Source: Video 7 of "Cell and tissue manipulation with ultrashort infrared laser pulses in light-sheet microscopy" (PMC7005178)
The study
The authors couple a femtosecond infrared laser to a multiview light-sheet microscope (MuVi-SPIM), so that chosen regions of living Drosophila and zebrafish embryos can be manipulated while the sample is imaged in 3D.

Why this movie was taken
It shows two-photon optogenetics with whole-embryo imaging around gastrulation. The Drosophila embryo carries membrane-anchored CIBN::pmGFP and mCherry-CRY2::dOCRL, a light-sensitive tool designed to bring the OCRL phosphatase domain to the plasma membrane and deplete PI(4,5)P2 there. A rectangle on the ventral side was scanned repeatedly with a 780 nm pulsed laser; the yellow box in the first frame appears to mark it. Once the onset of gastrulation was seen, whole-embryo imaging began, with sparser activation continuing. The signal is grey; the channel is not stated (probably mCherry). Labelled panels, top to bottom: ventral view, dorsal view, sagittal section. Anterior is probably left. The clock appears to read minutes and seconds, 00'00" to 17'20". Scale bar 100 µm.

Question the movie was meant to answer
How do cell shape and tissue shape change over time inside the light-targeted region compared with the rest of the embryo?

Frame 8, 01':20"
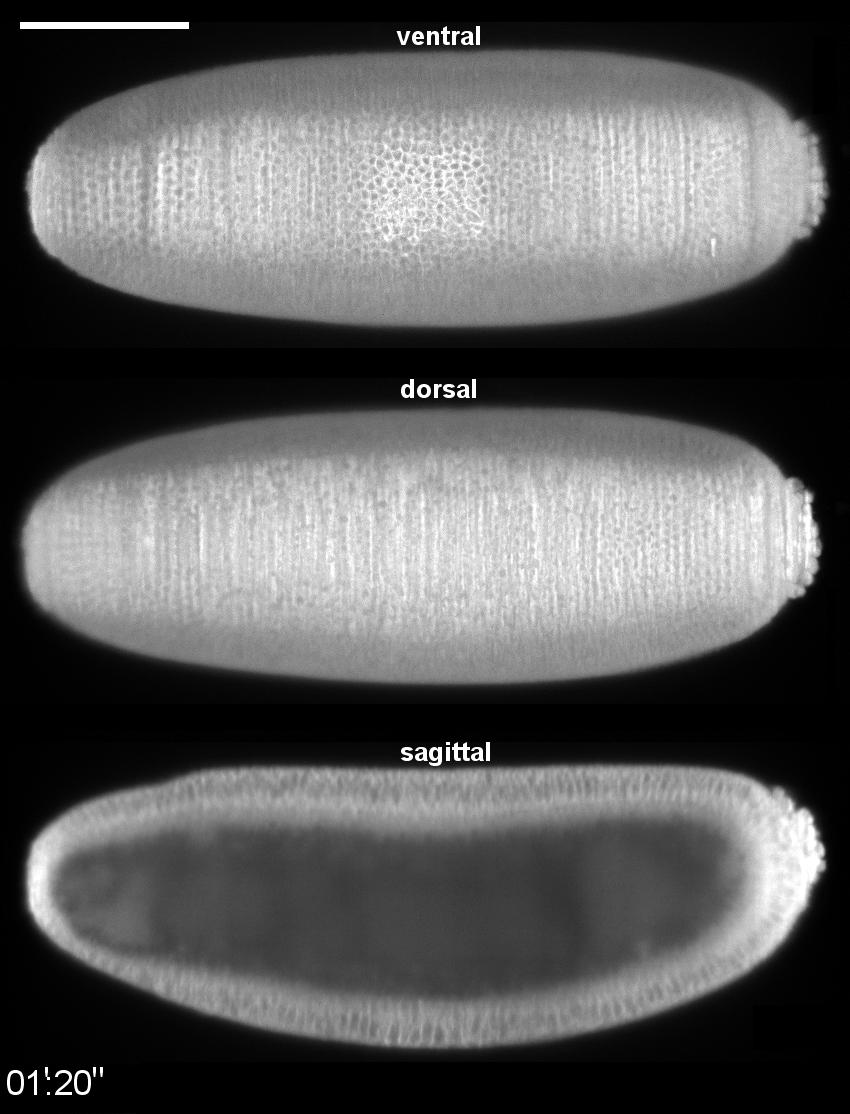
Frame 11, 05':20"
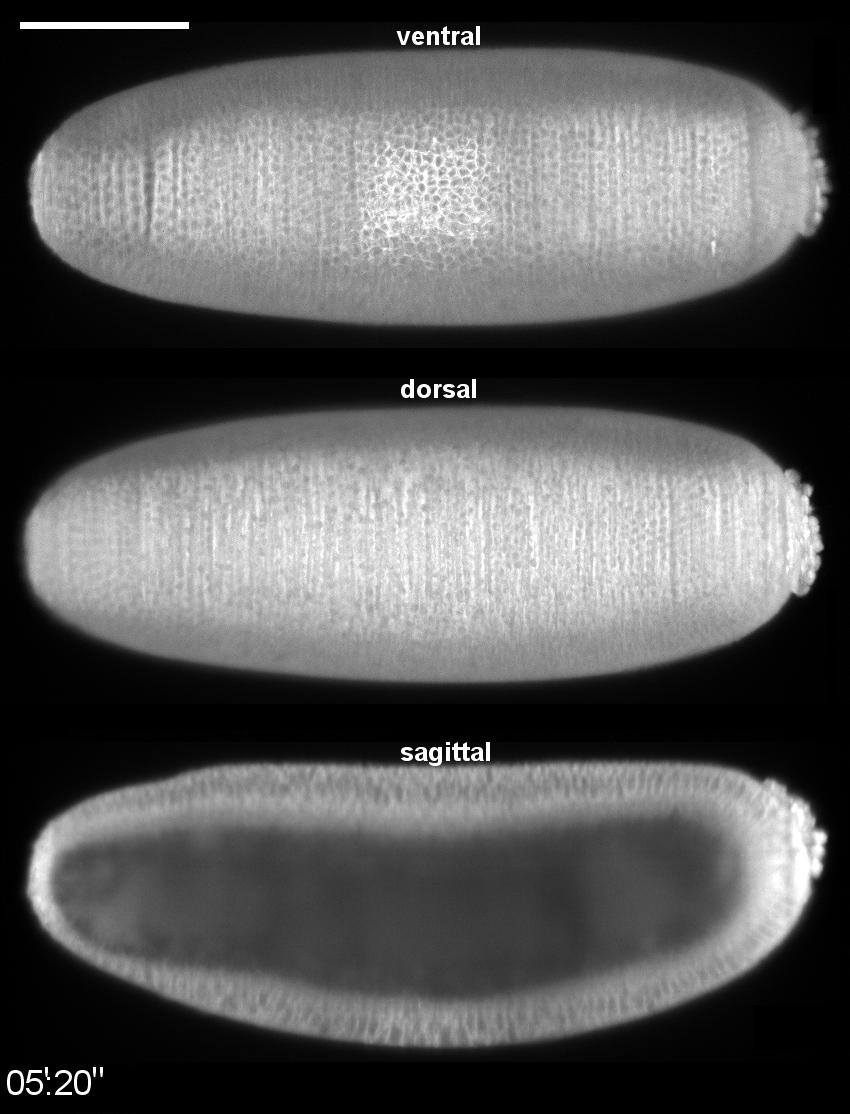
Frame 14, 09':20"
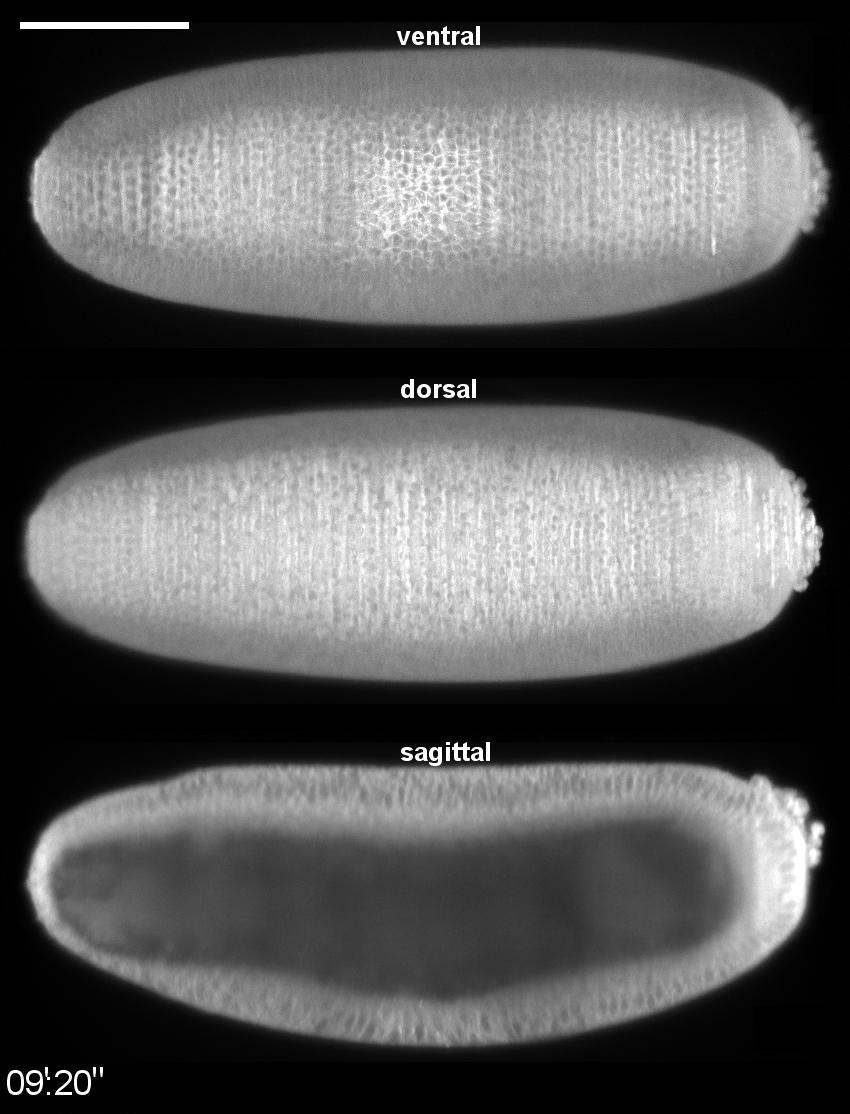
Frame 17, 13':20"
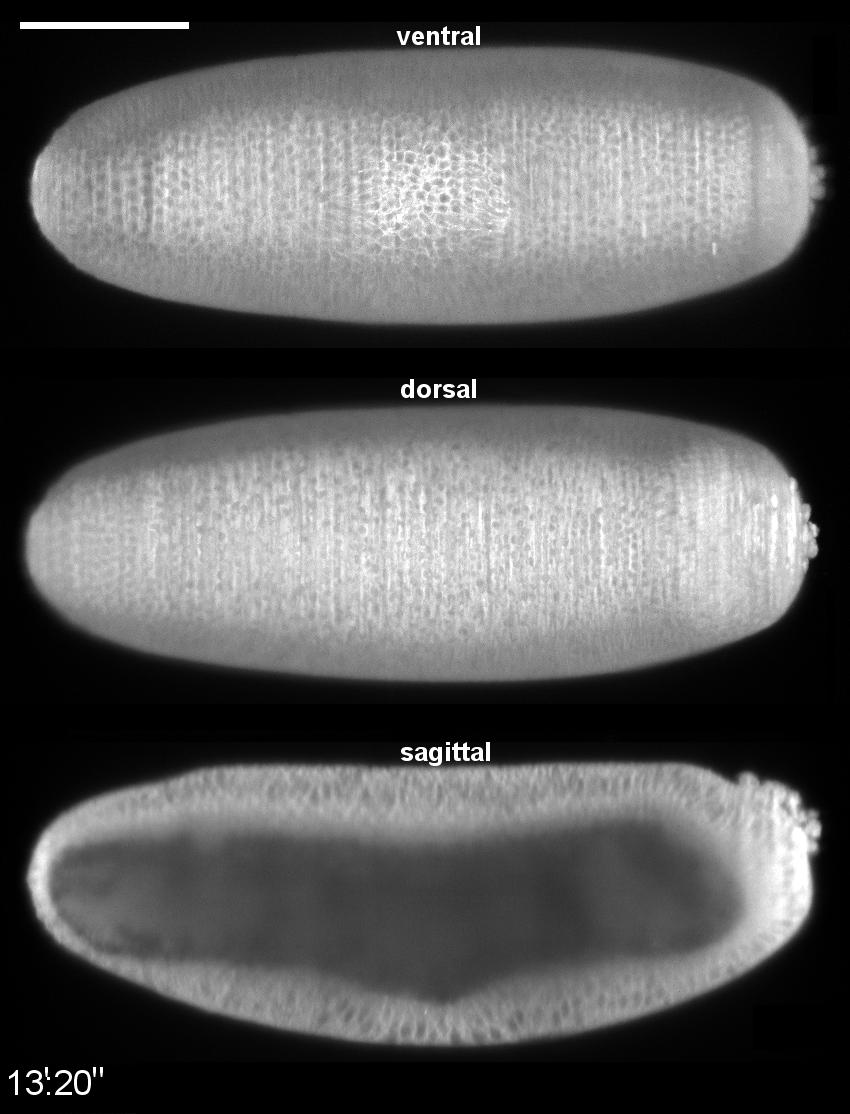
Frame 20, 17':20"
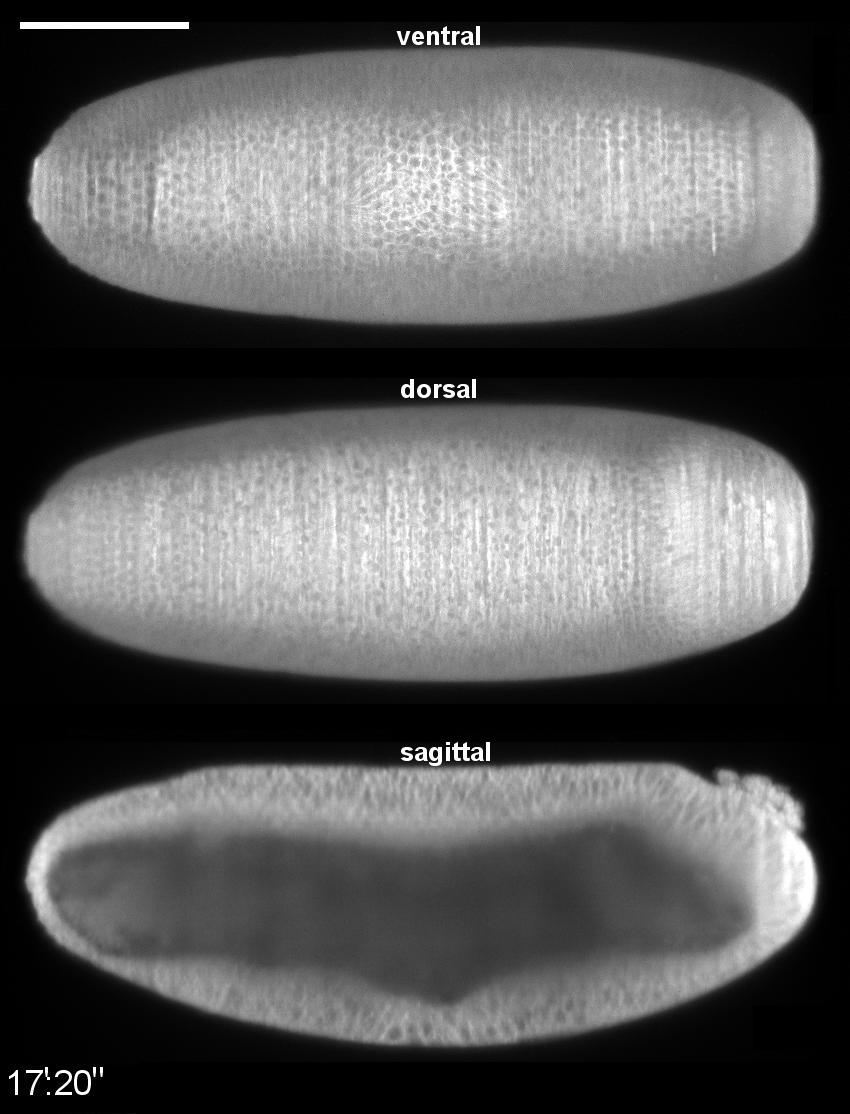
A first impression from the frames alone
Untreated mesoderm appears to stall in its tall state before shortening and folding. Seen: untreated ventral cells lengthen markedly by 13'20" and then gain only about 1 to 2 µm by 17'20", while the outer contour stays smooth. Established: ventral furrow cells first lengthen, then shorten as the tissue folds inward. Inference: a local patch may let neighbours constrict and lengthen but block the change to shortening, possibly because tension along the axis is no longer transmitted. A general delay would look the same, since the movie ends soon after.

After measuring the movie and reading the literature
Neighbours of blocked patch lengthen but don't fold
In one fly embryo whose mid-belly tissue was stopped from contracting, untouched cells on either side narrow and grow tall, then most slow down without folding inward before the film ends, an arrest already published for this same tool.

What cannot be settled comes first: there is one embryo, no unactivated timed control, no later time points and no tension readout. A halt cannot be told from a delay, and the proposed cause is untested.

Ventral furrow cells of the fly embryo normally constrict and lengthen for 10-12 min, then shorten as the sheet folds in (PMC8896829). Here the middle of that tissue carries a light-recruited phosphatase that blocks contraction. The first reader saw untreated neighbours grow tall and then seem to stop.

The pixels partly agree. The posterior flank rises from about 32 to 39.8 µm by 13'20", then to 40.8 µm by 17'20"; the anterior flank from about 31 to 37.0, then 37.5 µm. Rates fall from 0.88 to 0.26 and from 0.71 to 0.11 µm/min, while the patch does not lengthen. In 15 of 16 flank blocks there is no shortening. Against this, 6 of 6 blocks bordering the patch keep lengthening, the anterior ones without slowing; cells farther forward (x<280 px) barely lengthen or even shorten; at the lowest threshold part of the posterior flank hardly slows, and at the highest it seems to shorten, though that level is unreliable. The anterior outline also flattens. So the slowing belongs to the outer flanks next to the patch, not to all untreated cells.

The flanks have not folded: Fig 5d, at about frame 19 (offset from image matching), shows 2 of 2 flank sections tall and constricted under a round outline, although the text and a movie legend speak of a furrow. The 2 other embryos with unblocked mesoderm do fold, but both were manipulated in other ways.

The best explanation is known. With this tool Guglielmi et al. 2015 showed that inhibiting about 75 mid-furrow cells arrests invagination globally, and about 50 leaves neighbours hyper-constricted and outside or shallowly indented; the force-transmission reading is theirs. Only the flank height trace is left as possibly new.

Its timing, slowing about 9 min after lengthening starts, is where shortening is normally due, but only 3-4 min follow. Pole-cell staging does not help: one comparison embryo makes this one on time, the other late. Recruitment spills behind the drawn box, so the posterior edge may be partly activated; farther flanks show no sustained rise in a weak test.

Verdict: observation partly confirmed, interpretation partly supported, main biology already published. Dark controls and a longer record would decide.

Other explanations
(1) Film ends too soon or slow embryo, about 33%. FOR: by pole-cell position Movie 8 at 16'00" (front about 49 µm from the map edge) resembles Movie 4 at about 7'30", before that furrow opens at about 8-9 min. AGAINST: Movie 9's furrow opened about 10 min before its pole cells reached a similar place. The 2 embryos disagree 1:1, map cut-offs differ and both are manipulated, so staging settles nothing. (2) Spread or weak off-target activation of neighbours, about 8%. FOR: membrane texture is as high just behind the box (430-470 px, 6.4-8.1%) as in it (5.2-7.1%), and 470-530 px rises from 4.7 to 5.6% before falling back, so the activated zone is larger than drawn and the posterior patch edge may be partly activated. AGAINST: farther flanks show no sustained rise (230-290 px 3.4-4.2%; 530-600 px 2.9-3.6%), and flanks constrict strongly in Fig 5c. The test would miss low recruitment. (3) Display, focus or section drift, about 4%. AGAINST: steady mean brightness, both flanks agree, patch does not lengthen. FOR: threshold sensitivity. (4) A furrow uniform along the axis hidden from the sagittal cut: argued against by 2 of 2 round flank sections in Fig 5d.

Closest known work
Nearest: PMC4683098 (Guglielmi 2015; opened). Same CRY2-OCRL/CIBN tool and tissue: local inhibition of about 75 mid-furrow cells gives global arrest of invagination; about 50 cells gives hyper-constricted neighbours, not or only shallowly indented; about 25 gives two small furrows. What is left as new: only a height-time trace of the flanks in one embryo, which the passages I read do not give. PMC8896829 (opened): lengthening then shortening, switch at 9.3±1.6 min; early actomyosin inhibition stops or delays folding; differs in not blocking a mid patch. PMC9187723 (opened): repeated actomyosin ablation keeps ventral cells at the surface; the furrow is modelled as driven by tension between polar caps; differs in method. PMC7005178 (source, opened).

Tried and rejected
Pole-cell position as internal clock: two comparison embryos disagree. Threshold 0.7 heights: discounted as unstable, though they point to shortening. Movie 5 contour as numerical positive control for folding: noisy after closure, so the height measurement has no numerical positive control for shortening; Movie 5 was judged by eye. Texture test for off-target recruitment: no sustained rise in far flanks, but spill behind the box. First height script failed and was rewritten.

